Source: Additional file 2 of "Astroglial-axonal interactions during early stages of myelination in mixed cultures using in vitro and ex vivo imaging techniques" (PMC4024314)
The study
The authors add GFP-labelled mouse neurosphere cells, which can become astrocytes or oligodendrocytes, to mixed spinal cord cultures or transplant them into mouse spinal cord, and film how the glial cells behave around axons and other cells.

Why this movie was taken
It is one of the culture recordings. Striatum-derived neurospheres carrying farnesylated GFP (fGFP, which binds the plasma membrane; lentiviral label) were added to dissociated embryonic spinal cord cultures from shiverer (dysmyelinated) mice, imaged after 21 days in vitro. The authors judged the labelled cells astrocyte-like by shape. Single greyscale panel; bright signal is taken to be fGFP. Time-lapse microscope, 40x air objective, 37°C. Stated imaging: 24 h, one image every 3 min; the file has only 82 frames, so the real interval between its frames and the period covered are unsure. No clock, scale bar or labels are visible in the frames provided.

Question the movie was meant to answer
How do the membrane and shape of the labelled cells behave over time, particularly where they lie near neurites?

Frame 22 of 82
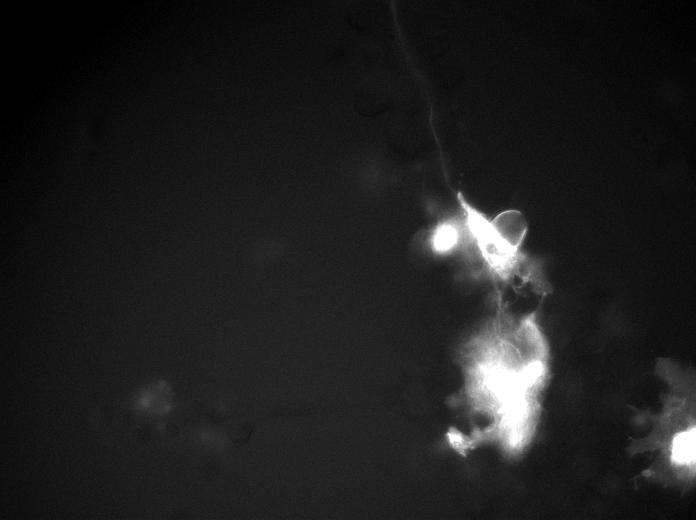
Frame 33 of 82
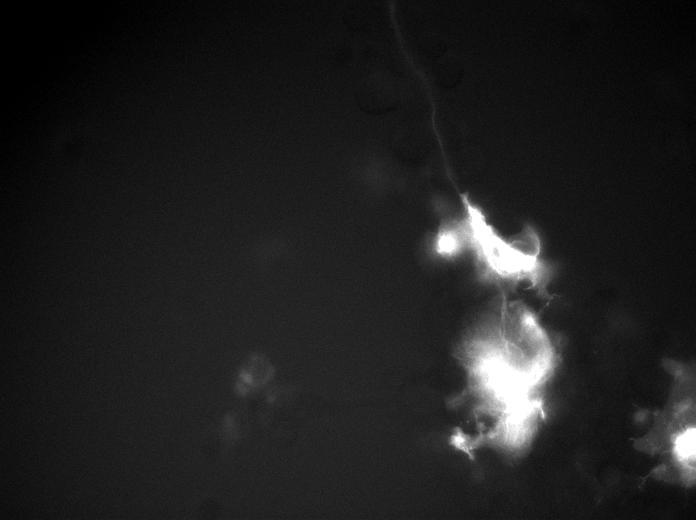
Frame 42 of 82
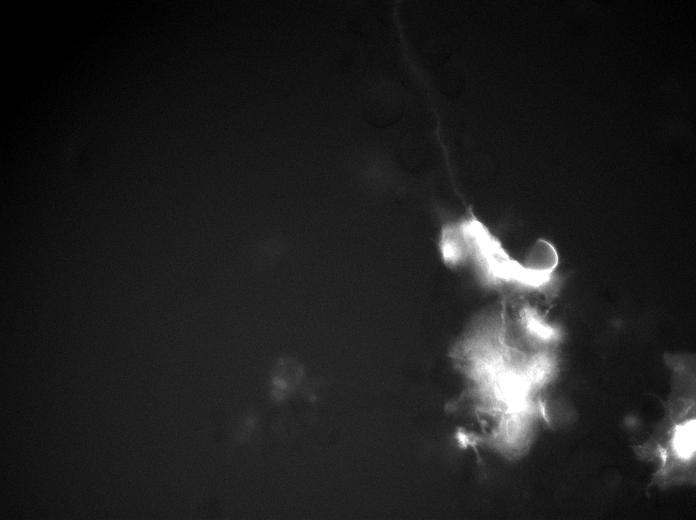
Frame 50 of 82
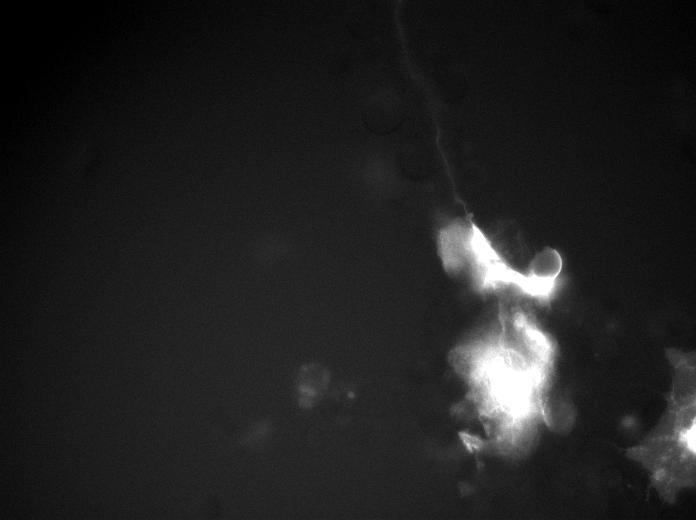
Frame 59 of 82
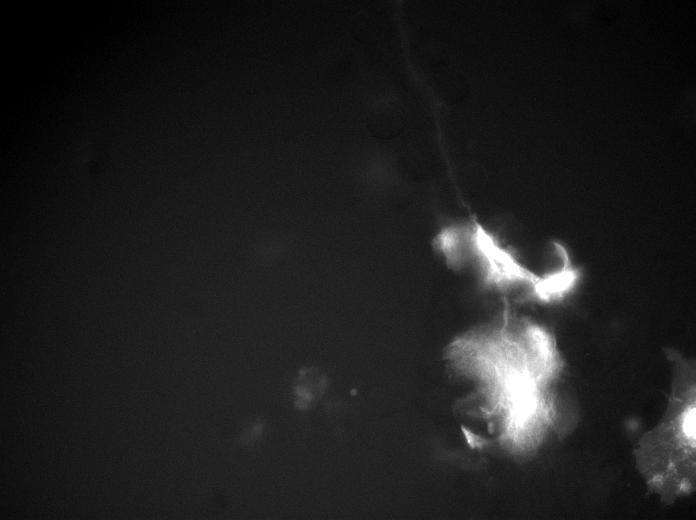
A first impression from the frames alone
A membrane dome of similar size is built, opened and rebuilt at one site on the cell. Seen: a sharply rimmed fGFP dome is present at frames 21-22, is a small ring at 28, and returns at 42, 68-69, 72 and 79. By eye its width is similar each time, about the thickness of the cell body or slightly less. Between these times it is an open sheet, cup or horn. Established: circular ruffles are usually single short events and ordinary blebs retract within minutes. Inference: a lasting local organiser (actin hotspot, adhesion, weak cortex or volume-regulating site) sets both place and size. A recurrent dome that repeatedly opens fits neither standard structure well.

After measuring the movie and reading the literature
Glial membrane dome repeatedly opens and closes
In one filmed glial cell, a thin round membrane at its moving end opens and closes several times over about three hours, possibly because it is reaching around an unlabelled neighbouring cell, although no enclosed cell could be seen.

The cause could not be tested: no frame shows a body inside the dome, because glare from the saturated cell hides the site, and one focal plane cannot separate a cup around a cell from a curved ruffle. Everything below rests on one dome, on one cell, in one movie.

What is seen is real. From about frame 13 a thin, bright-edged membrane stands on the moving end of a labelled glial cell and keeps returning to a near-circular outline until it collapses at frames 80-82. Six clear phases give mean diameters of 27 to 34 pixels. Between them the rim opens: coverage of its upper half falls to 30-55% at frames 37-41 and 36-58% at 51-63, and recovers in between and afterwards. Figure 4's printed times match 3 min per frame, so this lasts about 3.2 hours.

Size and place are less fixed than claimed. Block means differ by about 28%, and the centre travels about 50 pixels, or 1.6 diameters, beyond the drift of the nearby neurite. The membrane is rarely lost; it is mostly one sheet changing its coverage. This removes most of the case for an internal organiser that sets both.

My preferred account is a cup reaching around an unlabelled neighbour. Its best evidence is that the rim has free ends, with the gap first on the right, then the upper left, then as a slit at the top, which a closed bleb should not show. Unlabelled round cells do line the same neurite, and Figure 4B is crowded with them. But the size match is weak: outline fits span 20-42 pixels and vary for the same cell. The body would also have to be carried along. Target-free ruffles are a serious rival, since they can recur at one place (PMC4289068). I put wrapping at 0.45 and ruffles at 0.35.

It did not recur: 0 of 3 other movies show cycling. S1 has a lasting sphere that shrinks; the two tissue movies cannot test it.

The paper shows this structure in Figure 4 and calls it a bleb deposited on the axon. What is left as new is the opening and closing and its measurement. The nearest known behaviour is astrocytes engulfing whole dead cells (PMC3312890); fGFP oligodendrocyte 'bubbles' (PMC3267745) and repeated axon wrapping (PMC10198724) are related. A host-cell label or z-stacks would decide it.

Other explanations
1. Curved or circular ruffles, macropinocytic cups, without a target (about 0.35). For: free edges, horns, sheets, spikes (frames 15-16, 20, 24, 81), travel with the moving end, varying size. PMC4289068: circular ruffles recur at the same position, typically every 5-6 min. Against: similar arc size for about 3 h although coverage changes widely.
2. Blebs, as the authors say, or a vacuole-like swelling (about 0.15). For: smooth closed-looking rings at 28-29 and 69-72, size changes, S1's lasting sphere. Against: gaps in the rim, edge-on sheets, hours of persistence.
3. The first reader's lasting internal organiser setting place and size (about 0.04). Not tested by any reporter here; site and size are both less fixed than claimed. A local ruffling hotspot would overlap with rival 1.
4. Unrelated objects in focus drift or processing artefact (about 0.01): continuous attachment, no repeated frames.

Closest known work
NEAREST
- PMC4024314 (source; opened): the same structure, called a bleb that changes shape and size. Left as new: the opening-closing record with measured diameters and moving gap, in one dome.
- PMC3312890 (opened at passages): astrocytes in mixed cultures gather and engulf whole dead cells. Same as the proposed behaviour; scratch injury, and repeated opening not described in the passages read.

OTHERS
- PMC3267745 (opened at passages): same group, fGFP in shiverer cultures, oligodendrocyte-lineage 'bubbles' that wind around neurites and contain MBP; read as myelin deposition.
- PMC10198724 (opened at passages): oligodendrocytes repeatedly wrap and unwrap the same axon domain, 80-90% lost; zebrafish axons, not a round body.
- PMC4289068 (opened at passages): circular ruffles recur at one position in fibroblasts, contrary to the first reader's 'usually single events'.
- PMC5912901 (not opened, abstract only): myelination of neuronal cell bodies.

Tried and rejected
- A first circle fit collapsed to the minimum radius and was replaced by RANSAC on ridge points, still unreliable at 13-18, 24-25, 27, 37, 58-65 and 81.
- Searching for an enclosed body by contrast stretch and high-pass, before, between and after domes: inconclusive, glare.
- Size matching to unlabelled cells: compatible but too loose to count as a test.
- A small round outline near (510,222) at frames 50-62 is a separate faint structure.
- Micrometres: the ring looks about 5 µm against the Fig 4B bar, but the box may be a separately scaled inset, so no size is claimed.
- Astrocyte or oligodendrocyte identity cannot be told.

